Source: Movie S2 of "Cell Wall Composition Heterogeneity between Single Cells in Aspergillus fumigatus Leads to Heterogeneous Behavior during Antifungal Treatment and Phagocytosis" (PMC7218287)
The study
The authors measure how cell walls differ between genetically identical conidia (asexual spores) and germlings, using flow cytometry and microscopy, and test whether such differences relate to how single cells respond to an antifungal drug and to macrophages.

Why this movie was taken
It is one of several example time-lapse movies of single cells. Conidia of strain MFIGRag29, which express the red fluorescent protein Katushka in the cytosol, were put in liquid minimal medium with 0.5 µg/ml caspofungin, which targets cell wall synthesis, at 37°C. Katushka marks intact living compartments; a compartment that lyses loses it. Calcofluor White (25 nM), which labels wall chitin, was also present. The movie is a single greyscale panel with no labels; it is probably the Katushka channel, but this is not stated. Confocal Z-stacks were taken about every 30 min, starting about 1 h after immersion. No clock or scale bar is shown.

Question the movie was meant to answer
How does an individual cell grow and behave over time in caspofungin, and does it stay intact?

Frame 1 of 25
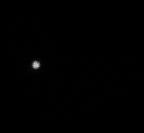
The system is a single Aspergillus fumigatus conidium, a uninucleate spore whose wall of β-1,3-glucan, chitin and galactomannan holds in a pressurised cytoplasm. In other work, a conidium given water and nutrients at 37°C breaks dormancy, swells evenly for several hours while it loosens and rebuilds its wall, then fixes an axis and pushes out a germ tube. Vesicles deliver synthases and membrane to the tube's tip, where new wall is soft and must be strengthened quickly against turgor. Caspofungin blocks β-1,3-glucan synthase, so the test is whether this cell can still build a germ tube and whether its tip, or any compartment behind it, bursts. Fungi often compensate by making more chitin, and whether this cell does so cannot be read from one channel.

At about 1 h in drug the conidium is intact and has not germinated: it is a compact, round body with no outgrowth. If this is the Katushka channel, as is likely, the signal filling the body means the membrane is holding in cytosolic protein. The cell is probably at or just entering isotropic growth, when little new wall is needed, so the drug would not yet be expected to show much effect.

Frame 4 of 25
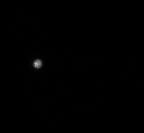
The conidium has probably begun isotropic growth: by about 2.5 h in drug the body is roughly 10% wider, most clearly in the last two scans, and still rounded with no germ tube. If it is near-spherical, that is about a third more volume. In other work, such swelling comes from water uptake and turgor pushing on a wall that is being loosened and remodelled. The cell can still expand in caspofungin, perhaps because the existing spore wall carries most of the load and the drug does not block the loosening.

The signal, if Katushka, has dimmed per unit area but still fills a sharply bounded cell, so there is no sign of lysis. Dilution into a larger volume fits best, because the whole-cell total fell by only about a tenth at most; two untreated conidia in a companion movie of this study dim as they first swell too, so this is not a drug effect. The cytosol also now looks uneven, brighter on one side; growing vacuoles that exclude the protein are one possibility, but at this resolution the pattern cannot be taken as a chosen germination site.

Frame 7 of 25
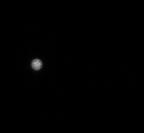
The conidium is now clearly in isotropic growth. By about 4 h in drug it is roughly 25–30% wider than at 2.5 h, having enlarged steadily from scan to scan, so a near-spherical body would have about doubled its volume. It widens on all sides, with no bulge or germ tube, which suggests wall expansion is still spread over the whole surface. Caspofungin has not stopped this phase; probably loosening of existing wall and addition of other polymers keep pace with turgor. Untreated conidia in a companion movie widen a little more over the same scans, but so do other treated ones, so this cell's slightly slower swelling may be individual variation and not the drug.

The signal, if Katushka, fills the larger cell without dimming further, so the membrane is holding. The cell has probably resumed protein synthesis and is making new reporter fast enough to offset dilution, unless display scaling hides a loss. The brighter patch shifts between scans and does not stay on one side, further evidence against it marking a germination site; moving vacuoles or a turning cell could explain it.

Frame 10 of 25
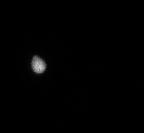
The conidium has now broken symmetry and is probably starting a germ tube. It kept swelling evenly until about 5 h in drug, reaching roughly 25% wider than at 4 h while still round. In the next scan, at about 5.5 h, one side has pushed out into a broad, blunt, tapering bulge, making the cell pear-shaped. In other work, this switch comes when Cdc42-type polarity proteins settle on one patch of cortex, and actin and microtubules steer vesicles there, so that turgor stretches wall mainly at that site. An alternative is local yielding of a drug-weakened wall; sustained elongation at constant width would favour a true germ tube.

The signal, if Katushka, fills both body and bulge and is somewhat brighter overall, so the membrane has held and reporter synthesis probably continues. The bulge is dimmer, as expected if it is thinner. Wall-building demand now rises at the tip, where caspofungin should begin to matter most.

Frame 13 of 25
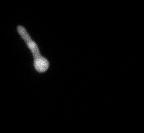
The conidium has made a true germ tube and switched from swelling to polarised growth. From about 5.5 to 7 h in drug, the bulge lengthened into a tube about 2.5 spore-body diameters long, adding roughly three-quarters of a diameter per scan, while the body hardly widened. Steady elongation at about half the body's width argues against passive yielding of weak wall. Polarity proteins and vesicle traffic are probably holding expansion at the tip.

The tip is building wall strong enough to hold turgor despite caspofungin, perhaps through residual glucan synthesis or extra chitin. Its pace does not rise, whereas two untreated germ tubes in a companion movie speed up to about one and a half diameters per scan or more by this stage, if filmed at the same interval. The drug may therefore be slowing this tip, though a treated tube in another movie of the set did speed up, so cells vary. The signal, if Katushka, runs unbroken from body to tip, so there is no lysis and no visible sealed-off compartment.

A brighter, slightly wider stretch stays at a fixed distance from the body over the last two scans. It may be a local widening of the tube holding more cytosol, or cytoplasm between vacuoles.

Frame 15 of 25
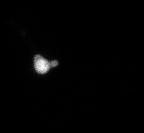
The germ tube has lysed, but the spore body survives and is already growing out elsewhere. Between about 7 and 7.5 h in drug, nearly all signal left the tube, leaving a small remnant at its last-seen tip and a fainter trace running almost one body diameter beyond it. The tube probably kept growing for most of the interval before it burst, since that is about one scan's growth; alternatively, the trace is cytoplasm shot out of the ruptured tip, as in other work where debris fans out from lysed tips (PMC3334906). Either way the tube did not detach, and abrupt loss fits rupture under turgor, probably where glucan synthesis was too weak. The rupture itself was not caught.

The body stays bright, with a sharp edge across a short stub at the tube base, so something sealed it off. A septum is likely, its pore plugged by a Woronin body, which in other work limits cytoplasm loss (PMC5345055); germlings still lacking septa do not regrow after lysis in this drug (PMC12884456). The unbroken signal noted earlier would not exclude such a septum.

By about 8 h, the body has put out a rounded projection, roughly half a body diameter long and about a third of the way round from the stub. It is probably a second germ tube from a new polarity site, though its narrow neck and swollen end leave a weak-wall bulge possible.

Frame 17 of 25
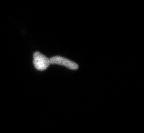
The surviving spore body has regenerated a true second germ tube, still in caspofungin. Between about 8 and 9 h in drug, the projection lengthened from half to roughly two body diameters, at about the first tube's pace, while staying near half the body's width. Sustained elongation makes the weak-wall bulge considered earlier unlikely; polarity proteins have probably re-formed a tip here, fed with vesicles. The tube curves as it grows, perhaps because its tip's growth direction drifted.

The sealed stub still has a sharp edge and the lysed tube has not refilled, so the barrier is holding well enough for the body to keep the turgor that growth needs. The signal, if Katushka, remains strong in the body and brightens in the new tube, consistent with a thicker tube receiving cytosol and continued reporter synthesis.

The tube's base remains a narrow neck. It may simply be the original exit site, or a septum may be forming there; cytosolic signal cannot tell. The new tip's wall faces the same risk of rupture.

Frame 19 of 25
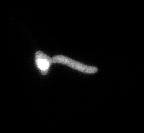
The second germ tube is still growing at its tip and has not ruptured: between about 9 and 10 h in drug, it lengthened from two to roughly three spore-body diameters at nearly constant width. Its slight change of heading near the tip suggests the vesicle supply point is wandering. It is now longer than the first tube when last seen whole, at about two and a half diameters, though the first may have grown on before it burst, so this is not proof that it has passed a dangerous length.

The spore body brightens strongly on the side away from the stub, already by 9.5 h and up to the display's ceiling, while the tube does not. That step at the neck suggests limited mixing, as a septum with a narrowed or plugged pore would give. The neck itself is only slightly dimmer than the tube beyond, which its narrowness could explain, so a septum is not shown. The body's dimmer margin shows the signal is also uneven inside it. Dense cytoplasm, or reporter gathered in a vacuole, could explain this.

By 10 h, a small, dim projection has appeared opposite the stub. It may be a third polarity site or a weak-wall bleb; one scan cannot decide.

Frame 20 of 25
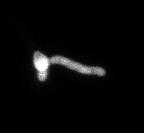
The spore body is probably starting a third germ tube, opposite the sealed stub, while the second tube keeps growing. Between about 10 and 10.5 h in drug, the small projection lengthened to roughly two-thirds of a body diameter, at a fairly even width a little over half the body's, and its signal rose. That favours a polarised tip over a weak-wall bleb, though another scan of elongation is needed.

The second tube added about half a diameter, so wall-building is now sustained at two tips at once. If a septum closes its neck, each compartment may be supplying its own tip, so one rupture need not kill both. Near the second tip, a slight narrowing precedes a blunt, slightly rounded end with a changed heading; growth may have briefly faltered and resumed off-axis, or the new wall may be yielding a little. The signal, if Katushka, fills every living part, so nothing new has lysed. The stub side of the body stays dimmer than its bright core, and nothing has crossed into the lysed tube.

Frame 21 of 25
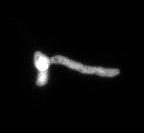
The surviving cell is now extending two tips at once, and the third outgrowth looks like a true germ tube. Between about 10.5 and 11 h in drug, it lengthened from two-thirds to nearly one body diameter without ballooning, the further elongation needed to make a weak-wall bleb unlikely. Its signal, if Katushka, rose sharply, nearly to the body's level. The spore body is therefore probably feeding it cytosol through an open junction, unlike the second tube, which stays far dimmer than the body. A faint dim line does cross the third tube's base, so a waist or an early, still open septum is possible there too.

The second tube sped up, adding nearly a full body diameter against about half in the previous scan. The narrowing near its old tip has become less distinct, and the new stretch is straight and even in width, which favours a brief falter and recovery over yielding wall. Residual glucan synthesis or extra chitin could be supporting it. Both tubes remain filled, so nothing new has lysed, and the sealed stub still holds.

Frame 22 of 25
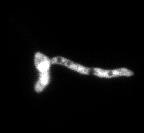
The second germ tube's cytoplasm has abruptly become patchy while its tip keeps growing in caspofungin. Between about 11 and 11.5 h, several dim gaps opened along a tube that had been evenly filled, and the cytosol between them brightened, so Katushka (if this is that channel) has been pushed into less space. Vacuoles that enlarge and exclude the protein are the likeliest cause, a change that in other work can come with ageing or stress. The deepest gap is a dim band across the full width, about two and a half body diameters from the spore. It is about a third of a body diameter thick, too thick for a cross-wall alone, so a vacuole filling the tube is likelier, though a septum could lie within it. Both sides stay bright, so neither has lysed.

The second tip added nearly another body diameter and changed from blunt to tapered, consistent with focused vesicle delivery. The third tube added about half a diameter and bent, confirming polarised growth. The brightest cytosol now runs from the body into it, supporting an open junction, while the stub side of the body is relatively dim but still filled.

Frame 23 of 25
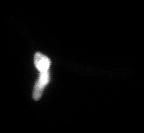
The second germ tube has lysed, while the spore body and third tube survive. Between about 11.5 and 12 h in drug, the whole tube lost its Katushka (if this is that channel), leaving a barely detectable trace along its former course. That trace and the abruptness favour wall rupture over detachment, though the rupture site was not caught. The trace ends about where the tip was last seen, so the tube added little before it burst; its cytoplasm had turned patchy one scan earlier, perhaps a sign of stress.

The body now ends sharply at the old neck and is still bright, so a plugged septum probably closed there, whether it formed earlier or during this interval. The dim band farther out did not save the stretch behind it: it was probably a vacuole or an incomplete or unplugged septum, unless both compartments burst separately.

The third tube added about half a body diameter, so the living part kept the turgor and vesicle supply needed for growth. Its newest stretch is dimmer, perhaps thinner or more vacuolated. Twice now, loss of a tube has spared the spore body, which suggests that sealing compartments, as well as wall strength, keeps this cell alive in caspofungin. In other work, mutants without septa suffer much wider hyphal damage from this drug class (PMC8376064).

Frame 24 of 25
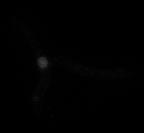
The last living compartment has lysed: between about 12 and 12.5 h in drug, the spore body and third tube lost nearly all their Katushka (if this is that channel) within one scan. Faint traces of all three tubes stay in place, so detachment or lost focus is unlikely; they are probably empty walls with some residue. The third tube's trace runs almost a body diameter past its last-seen tip, so it either grew on before bursting or shed cytoplasm forward. A rupture under turgor fits best, perhaps at this tip where new wall was weakest, but the site was not caught.

The shared loss supports an open junction between body and third tube. With no closed septum there, one rupture could drain both, whereas sealed necks had twice spared the body; separate ruptures within the same half hour cannot be excluded.

The body keeps a dim, rounded remnant a little over half its former width, and a smaller one sits where the third tip was last seen. These could be collapsed cytoplasm, or reporter held in a vacuole; at this brightness, the first is unlikely to be an intact compartment, though another scan would test that.

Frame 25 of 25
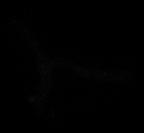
The cell now has no compartment left that holds its cytosol: between about 12.5 and 13 h in drug, the rounded remnant in the spore body also disappeared. Its loss one scan later suggests a slower second stage of death, perhaps collapsed cytoplasm leaking out or proteases degrading trapped Katushka (if this is that channel). A vacuole, or a small sealed compartment that outlived the main rupture, could also have burst late.

The spore body and all three tubes remain as barely detectable outlines close to their old positions, with a small spot beside the outer part of the third tube. This again argues for lysis in place; the outlines could be leftover protein, autofluorescence or wall dye bleeding through.

Caspofungin therefore did not prevent this cell from swelling or germinating, but compartments failed in turn after walls had extended. Sealing bought time for regrowth twice, until the body itself was lost. Why it lasted this long cannot be read from one cell.

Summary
An *Aspergillus fumigatus* cell grows by delivering new wall to sites where turgor stretches it, and closed septa let one compartment survive a neighbour's rupture. In caspofungin, which blocks β-1,3-glucan synthesis, this conidium swelled evenly from about 2 to 5 h and broke symmetry at about 5.5 h. It extended a germ tube until at least 7 h. By 7.5 h that tube had lost its signal, but the spore body stayed filled behind a sharp edge, probably a plugged septum. A second tube was visible by 8 h and a third by 10 h, and both grew together until 11.5 h, when the second tube's cytoplasm turned patchy. That tube lysed by 12 h, again sparing the body. The body and third tube then emptied together by 12.5 h, and the last rounded remnant was gone by 13 h. Faint outlines of all three tubes stayed in place, so lysis under turgor is the likeliest cause, although no rupture site was caught.

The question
The cell swells, germinates and makes three polarised tubes in caspofungin, but it does not stay intact. It loses its compartments in three steps: first tube, second tube, then body with third tube. The movie answers this clearly for one cell, provided the channel is Katushka. Frames 1 to 13 show swelling and germination, frames 14 to 15 the first loss and regrowth, frames 17 to 22 later growth, and frames 23 to 25 the final losses. A companion movie of two untreated cells shows no lysis in tubes five to six body diameters long, longer than this cell's first tube, and treated cells in two others do lyse, so a drug effect is likely. The control stops after 12 scans, before any lysis here, so later ages are untested. Untreated tubes speed up while this cell's first tube did not, but one treated tube did too, so slowing is only suggested. The movie cannot show wall composition, or how typical this cell is.

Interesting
1. The body grew a new tube from a different site within about 30 min of the first loss being seen. The third tube began before the second lysed, so injury is not needed to start one. Rupture may free polarity machinery, or this may be ordinary multiple germination. Confidence in the timing is good, in the cause low. Test: laser-ablate tubes without drug while imaging tagged Cdc42.

2. The tube that shared the body's brightness died with it, while the one that stayed dimmer died alone. Septum closure may decide how far damage spreads, as septum-less mutants suggest (PMC8376064). Faint dim lines cross the bases of both tubes, so they do not tell closed from open. Confidence is low to moderate, from three events. Test: tag septa and Woronin bodies, delete *hexA*, and score survival.

3. The spore body brightened strongly between about 9 and 10 h, while the second tube hardly changed. Reporter may have gathered in a vacuole, or cytoplasm become denser or synthesis risen behind a barrier. The steady tube argues against a change in display scaling, so confidence in the rise is good, although its size is clipped; in its cause it is low. Test: add a vacuole marker and photobleach across the neck.

